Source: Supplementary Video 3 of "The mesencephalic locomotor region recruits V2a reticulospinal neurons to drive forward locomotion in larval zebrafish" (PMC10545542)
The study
The authors locate the mesencephalic locomotor region (MLR), a brainstem area whose electrical stimulation triggers locomotion, in larval zebrafish, and examine how it relates to V2a neurons (vsx2-expressing) of the hindbrain, many of which project to the spinal cord (reticulospinal neurons).

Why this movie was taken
To image V2a neurons during a long MLR stimulation (40 s train; 10 Hz, 0.1 µA in the text) while the fish can move its tail. The larva is Tg(vsx2:GAL4;UAS:GCaMP6s), 6 days old, head fixed, tail free. V2a neurons express the calcium indicator GCaMP6s (brighter when calcium rises), imaged in a single spinning-disk plane, at 10 Hz according to the methods. Horizontal view, anterior left; brackets mark retropontine (RP) and medulla (Med). The image is grey with a purple overlay, probably the calcium signal change (colour scale not stated). Below, the tail angle trace is drawn, coloured by manually assigned episode: blue forward, orange struggle. No clock or scale bar is visible; playback speed is not stated.

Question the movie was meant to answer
Does calcium change in V2a neurons around MLR stimulation, in which cells and regions, and how does it relate to the type of tail movement?

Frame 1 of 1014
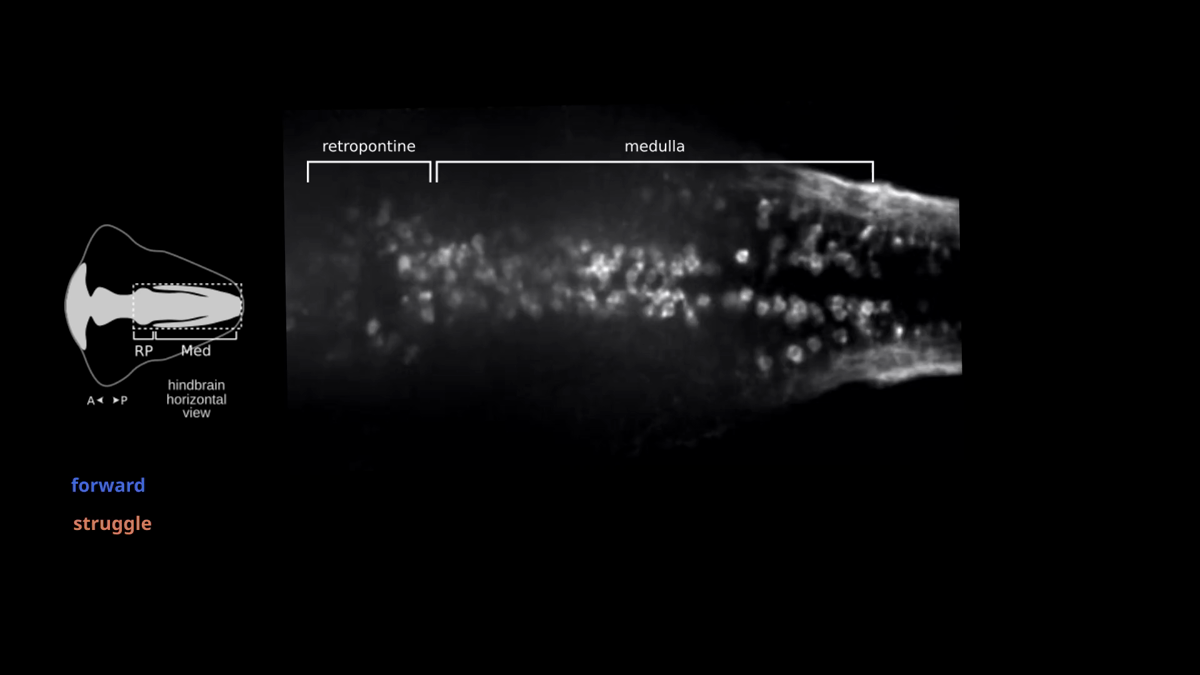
V2a neurons, the excitatory vsx2-expressing cells of the hindbrain, lie in two columns flanking the midline, from the retropontine region through the medulla toward the spinal cord. Many are reticulospinal: their axons carry brainstem commands to spinal circuits, which turn them into alternating left-right tail bends. In other vertebrates the MLR drives locomotion largely through reticulospinal neurons. The experiment tests whether MLR stimulation recruits V2a cells, which ones, and whether recruitment differs between forward swimming and struggling, which uses larger, stronger bends. Spiking opens voltage-gated calcium channels and GCaMP6s reports the calcium that enters, but it rises and decays too slowly to resolve individual tail beats or the 10 Hz pulses.

The network is now at its starting baseline: no calcium-change overlay marks any cell, and no tail trace has been drawn, so movement cannot yet be judged. Somata are visible at both levels, densest in the medulla, and several caudal ones appear as rings because GCaMP6s is largely kept out of the nucleus. Brightness differences between cells reflect expression and focus as well as resting calcium, so bright cells are not necessarily active. The streaked lateral bands at the caudal end are possibly axon tracts, but this plane cannot confirm that.

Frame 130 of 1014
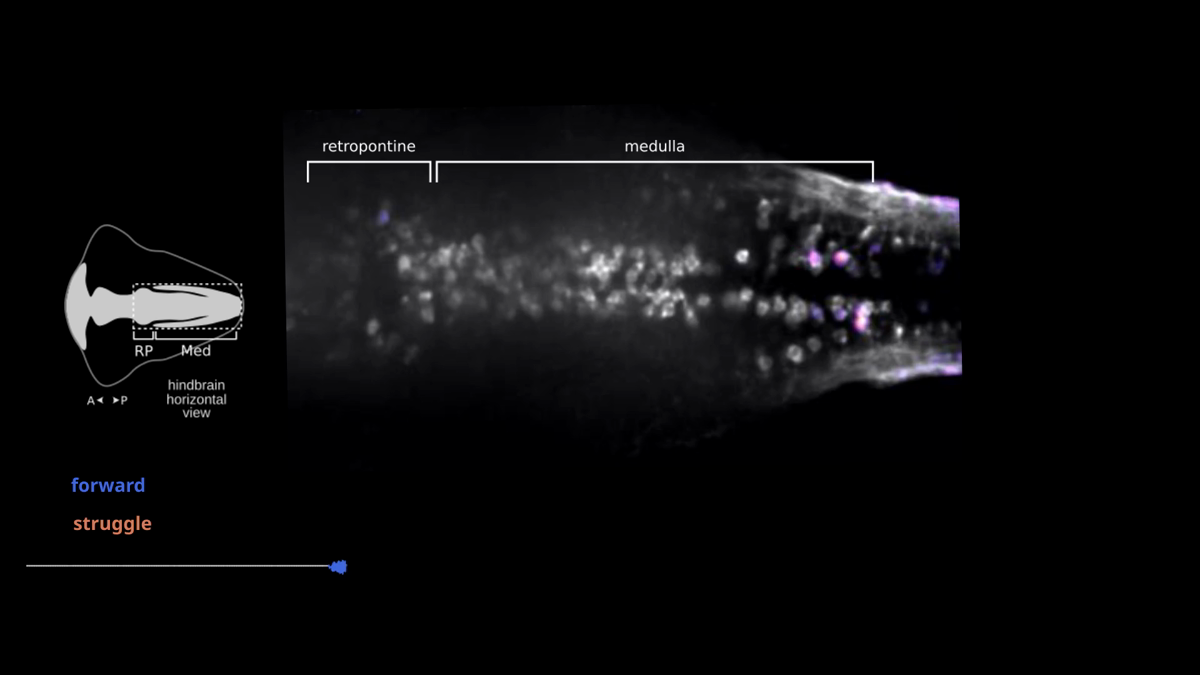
The larva goes from rest to forward swimming as a small set of V2a neurons at the caudal end of the medulla becomes active. Through most of the interval the tail trace stays flat and no cell shows a calcium change. Faint signal then appears in a few caudal medullary cells at about movement onset, though GCaMP kinetics and any smoothing prevent a firm ordering. By now several somata there are strongly marked on both sides of the midline, while the tail makes small bends scored as forward.

Bilateral recruitment fits alternating left-right bends, and the restriction suggests that gentle swimming needs few V2a cells: most medullary cells remain unmarked, and only one retropontine spot is weakly marked. In earlier zebrafish work, optogenetic activation of hindbrain V2a neurons evoked swimming. The lateral bands also brighten caudally, supporting axons or neuropil, although tissue movement at these edges could contribute. Stimulus timing is not marked, so MLR drive is probable, not shown.

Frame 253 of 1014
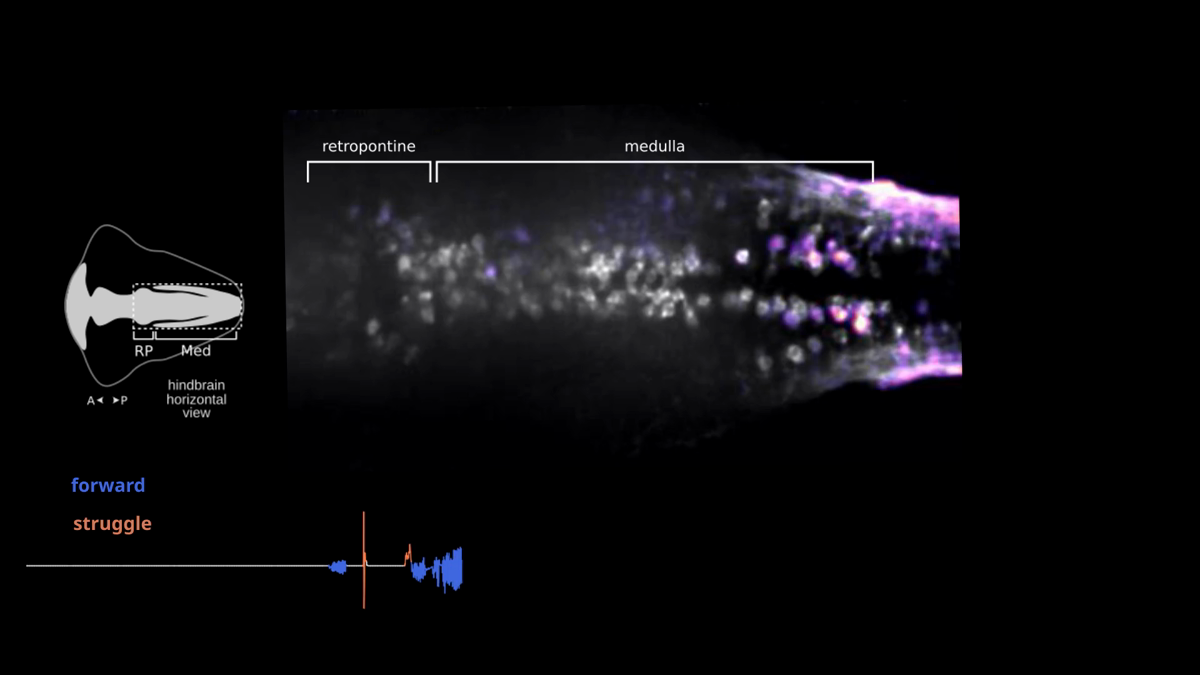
The V2a population shows different recruitment patterns as the larva alternates between behaviours. As the first forward bout ends, a retropontine cell or tight pair on one side starts to brighten, and it gains most of its signal while the tail is still, before a large, brief struggle follows. The struggle therefore cannot have caused most of this rise, which may reflect drive building toward it or activity tied to the bout's end. After the struggle a more rostral neighbour and a fainter contralateral cell brighten, while the caudal medullary somata fade. Retropontine signal then decays over the next pause, probably reflecting slow calcium clearance and GCaMP unbinding.

Late in that pause, one medial caudal cell on each side brightens one or two images before a small, one-sided deflection scored as struggle. It leads straight into forward swimming without a clear new retropontine rise, so it may belong to the start of the swim. Many of the same caudal medullary cells reactivate bilaterally, supporting a consistent forward-swimming group. As bends grow, these cells brighten, more neighbours join and the lateral bands intensify; a few rostral medullary spots appear. Stronger swimming may therefore use both greater firing and additional V2a cells, although accumulated calcium and tissue movement could contribute, especially in the bands.

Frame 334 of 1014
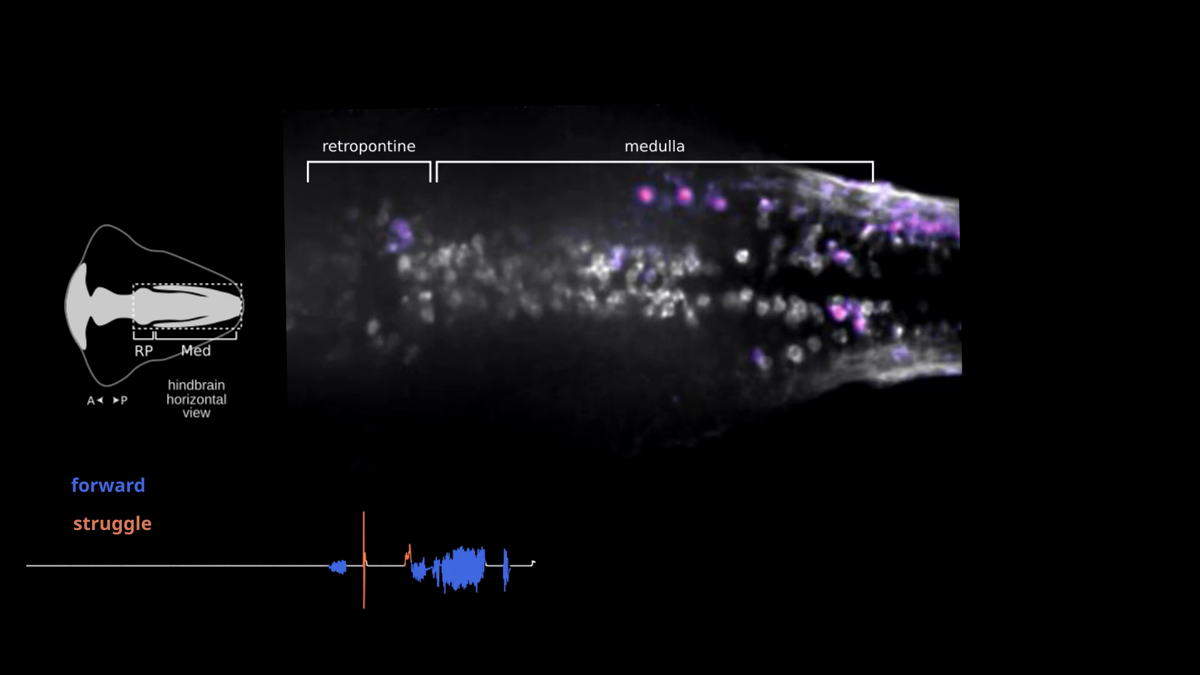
The forward-swimming V2a group winds down while a different set, on one side of the medulla, becomes active. The strong forward bout ends, and the caudal medullary somata then fade over the pause, far more slowly than the tail stops, as expected from calcium clearance and GCaMP unbinding. A brief forward bout does not visibly reverse this decline, perhaps because it adds too few spikes to offset the decay. The lateral bands fade too.

Meanwhile, a lateral row of cells well outside the midline column brightens one by one. The third cell was already weakly marked during the strong bout, the most rostral brightens steeply during the brief bout, and the one between them follows while the tail is nearly still; all three are strongly marked by now, each with a dark surround. Only one lateral cell, further caudal, responds weakly on the opposite side. On the row's side, two retropontine cells and some medial medullary cells also show modest signal. V2a activity can therefore rise without obvious movement, possibly from subthreshold or preparatory drive; discrete somata brightening separately make a focus shift less likely. A small one-sided tail deflection is just starting. In mice, V2a activity on one side turns the animal toward that side (PMC11001584), so asymmetric recruitment might bias bending here.

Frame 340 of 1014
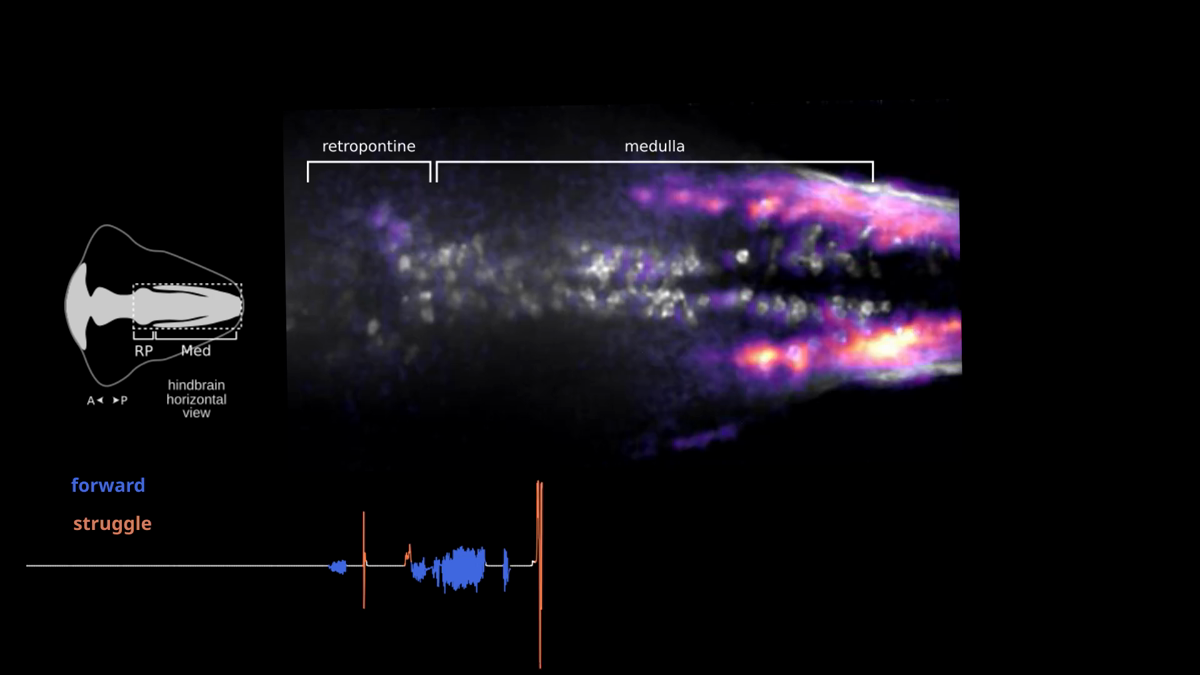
The larva breaks into its largest struggle so far, and lateral caudal medullary V2a neurons join on both sides. As the tail makes its first strong bend, two somata opposite the active lateral row brighten, one of them weakly marked beforehand; their focal rise, before the signal smears, supports real calcium entry. The tail then swings far to the other side and back, and strong signal spreads through lateral cells and bands bilaterally. This weakens a simple one-sided bending command, although the sides may fire at different phases that GCaMP6s cannot resolve. In earlier zebrafish work, lateral V2a cells of the caudal hindbrain are born first, and early-born V2a cells join powerful movements such as struggles, while medial, later-born ones join weak swimming (PMC6449084).

The medial caudal cells lose their marking within an image or two, much faster than calcium clears, while signal appears in the midline gap and beyond the edge of the lateral band. The tissue has therefore been displaced, so neither the medial cells nor the bands can be read at this moment. The retropontine cell that was bright around the first large struggle has begun to brighten again.

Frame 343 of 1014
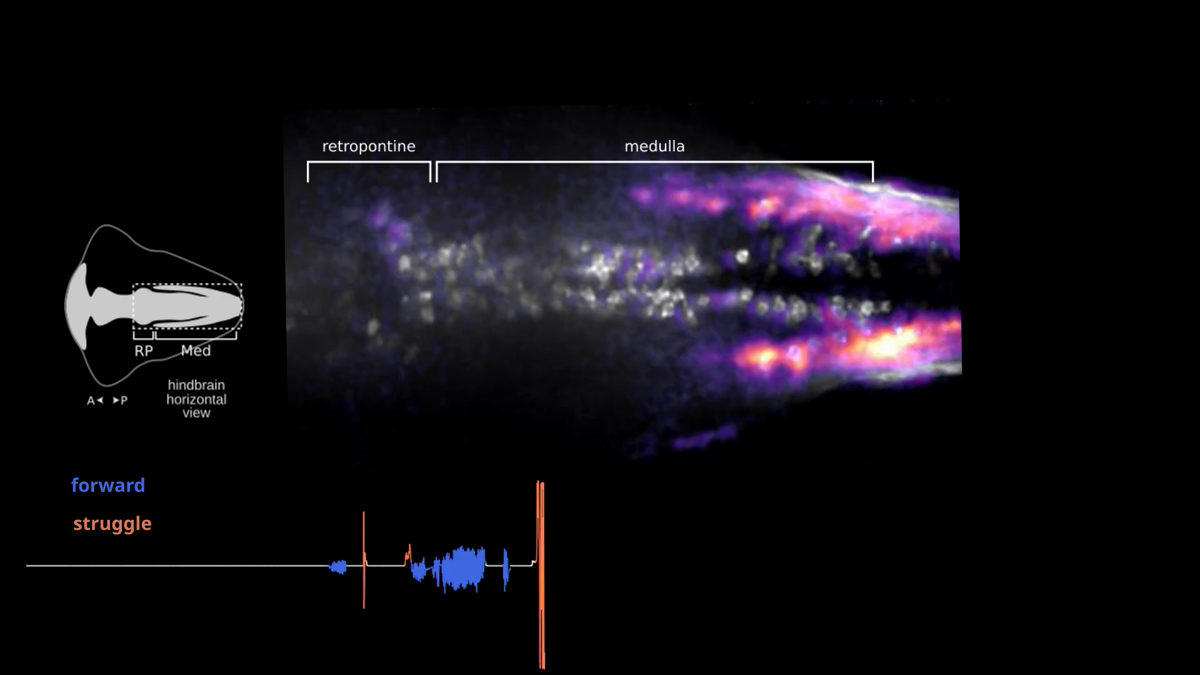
The struggle continues as a rhythm rather than a single flick: the tail swings through at least one more very large bend to each side, almost retracing the previous swings. Spinal circuits probably generate this alternation, with commissural inhibition silencing one side while the other contracts, and descending V2a excitation could sustain it. In other zebrafish work, struggling engages partly different spinal interneurons from swimming.

The V2a population shows no visible change. Lateral caudal medullary cells stay strongly marked on both sides, the medial forward-swimming group is still hidden by the displacement, and the retropontine cells remain modestly marked. The calcium pattern is practically identical while the tail reverses, so the same calcium image is still displayed beside the faster-sampled tail trace. It therefore cannot show whether V2a firing is steady or switches sides with each bend.

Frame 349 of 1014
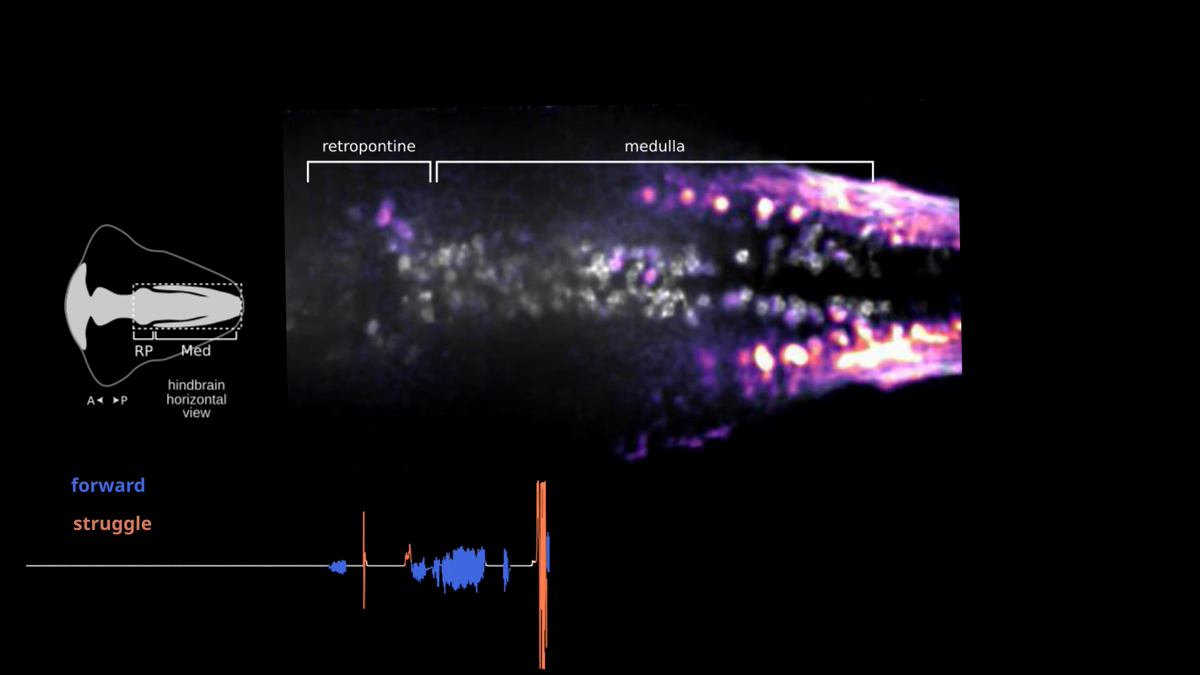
The struggle gives way to swimming scored as forward, while calcium in the lateral caudal medullary V2a cells climbs further on both sides. Most of this rise comes before the forward segment appears, so it probably reflects firing during the struggle, with GCaMP6s still accumulating signal, rather than a response to the new movement. As the smear clears, the signal resolves into discrete somata: a row of five on the side active earlier, and opposite it two very strongly marked cells plus a merged caudal group. This supports genuine bilateral recruitment, although the tissue's return to place must account for some of the apparent gain.

The retropontine cell that was bright around the first large struggle rises sharply again, from near baseline to roughly three quarters of its earlier peak, and two mid-medullary cells near the midline become marked. Several caudal medial cells opposite the row also reappear, but most are only back near their level before the displacement, so this is not clear new recruitment. Medial cells on the row's side stay dim. Most medial cells remain unmarked, so even this vigorous struggle engages a selective V2a subset.

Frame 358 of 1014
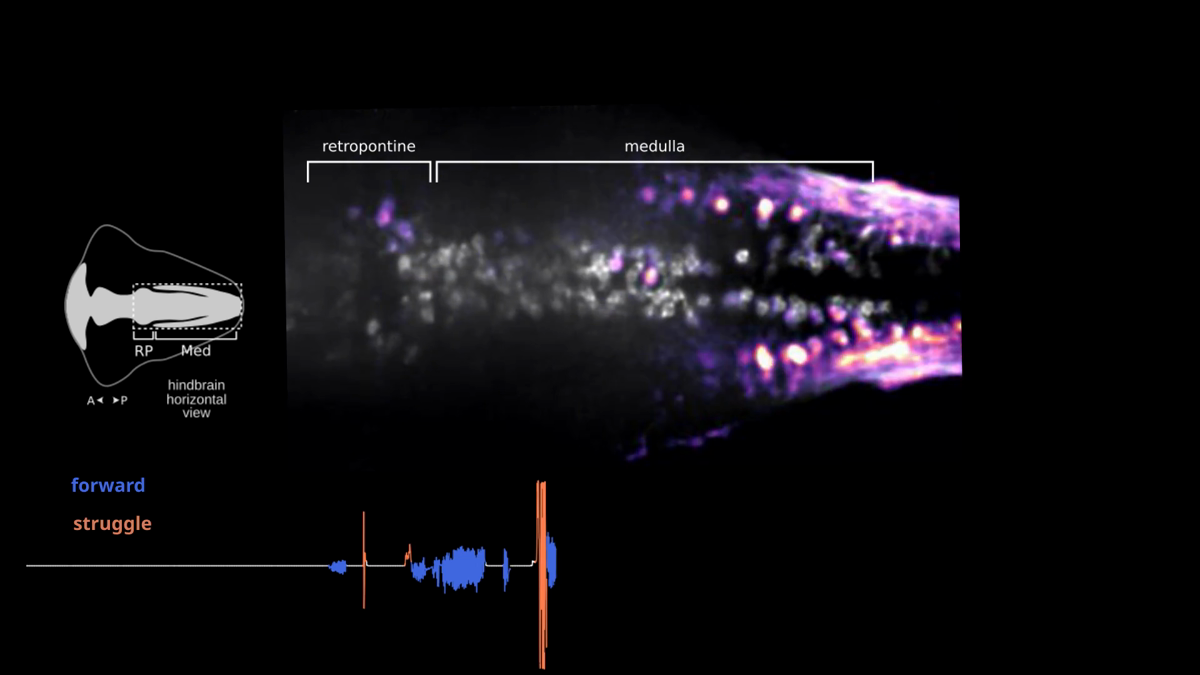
The larva settles from struggling into sustained forward swimming, while calcium in the lateral V2a cells stops climbing and starts to fall. The tail now beats with bends about as large as those of the earlier strong forward bout, yet the lateral bands dim on both sides, the merged caudal group shrinks, and the more rostral cells of the lateral row fade. This supports the idea that their rise belonged mainly to the struggle. The slow decline probably reflects calcium clearance and GCaMP unbinding, so some continued firing cannot be excluded; the brightest somata look saturated on the display, which could hide a fall.

The medial caudal forward group is only starting to respond: a couple of cells on the row's side gain a little signal, and those opposite barely change. The bout is probably too young for GCaMP6s signal to build much. One mid-medullary cell near the midline keeps brightening, while the retropontine cell active in the struggle holds its signal.

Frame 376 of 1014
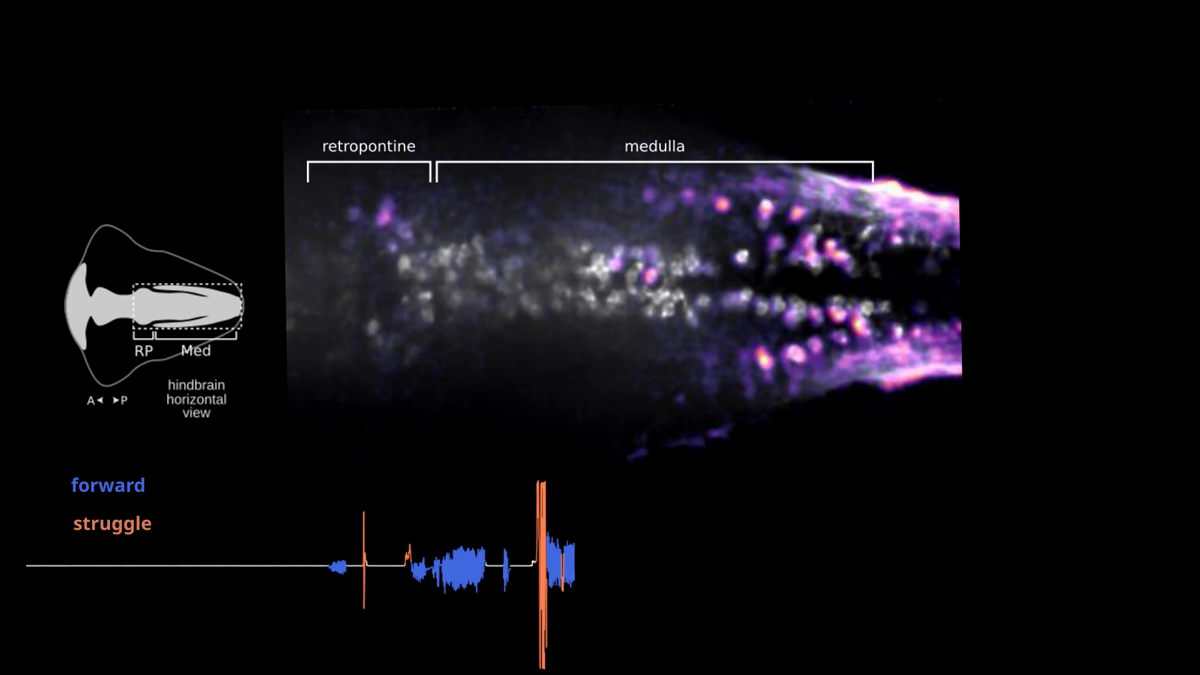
The forward-swimming V2a group comes back on as the larva keeps swimming, while the struggle-associated lateral cells continue to wind down. Medial caudal cells brighten gradually, most clearly in the cluster on the lateral row's side; opposite, several medial cells already marked after the struggle brighten modestly. These lie where the group active in the earlier forward bouts did. Their delay fits GCaMP6s summing spikes over many tail beats.

Over the same interval, the large lateral somata dim on both sides and the band opposite the row weakens. Opposite changes in neighbouring cells argue against a focus shift or general calcium rise, and support partly separate V2a pools for the two behaviours. A brief, smaller episode scored as struggle interrupts the swimming without a visible new lateral rise, so lateral recruitment probably depends on struggle strength or duration. The retropontine cell changes little.

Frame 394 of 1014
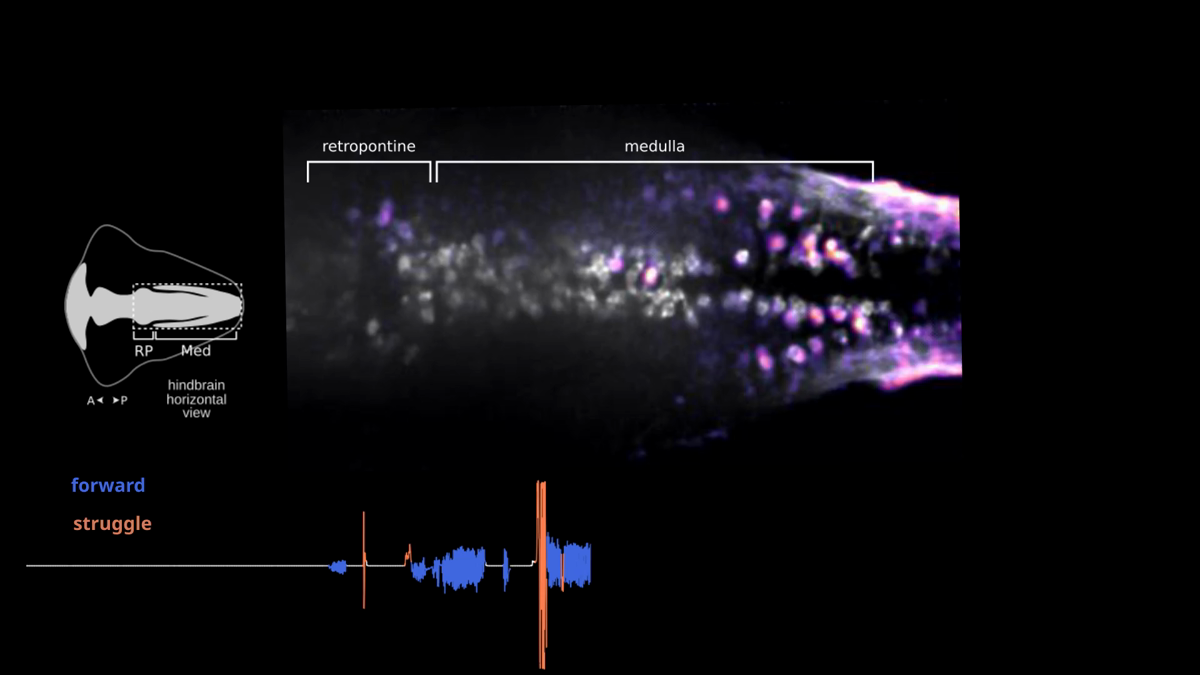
The medial caudal V2a group stays active while the larva swims forward without interruption, and the struggle-associated lateral cells keep losing calcium. The tail holds bends of roughly constant size. Most medial cells hold or raise their signal, and several, on both sides, are still climbing. Because GCaMP6s signal decays once firing stops, this probably means these cells keep spiking to offset calcium clearance, which fits excitation that sustains swimming rather than only starting it.

The lateral cells provide a useful comparison in the same plane: the large soma opposite the row dims steadily, and several row cells fade more modestly. Sustained swimming therefore does not maintain their calcium, strengthening the case for partly separate pools, although weak residual firing remains possible. The struggle-associated retropontine cell also loses about a third of its signal, so it too is not being driven more by this swimming. One mid-medullary cell near the midline gets somewhat brighter, so the activity is not exclusively caudal.

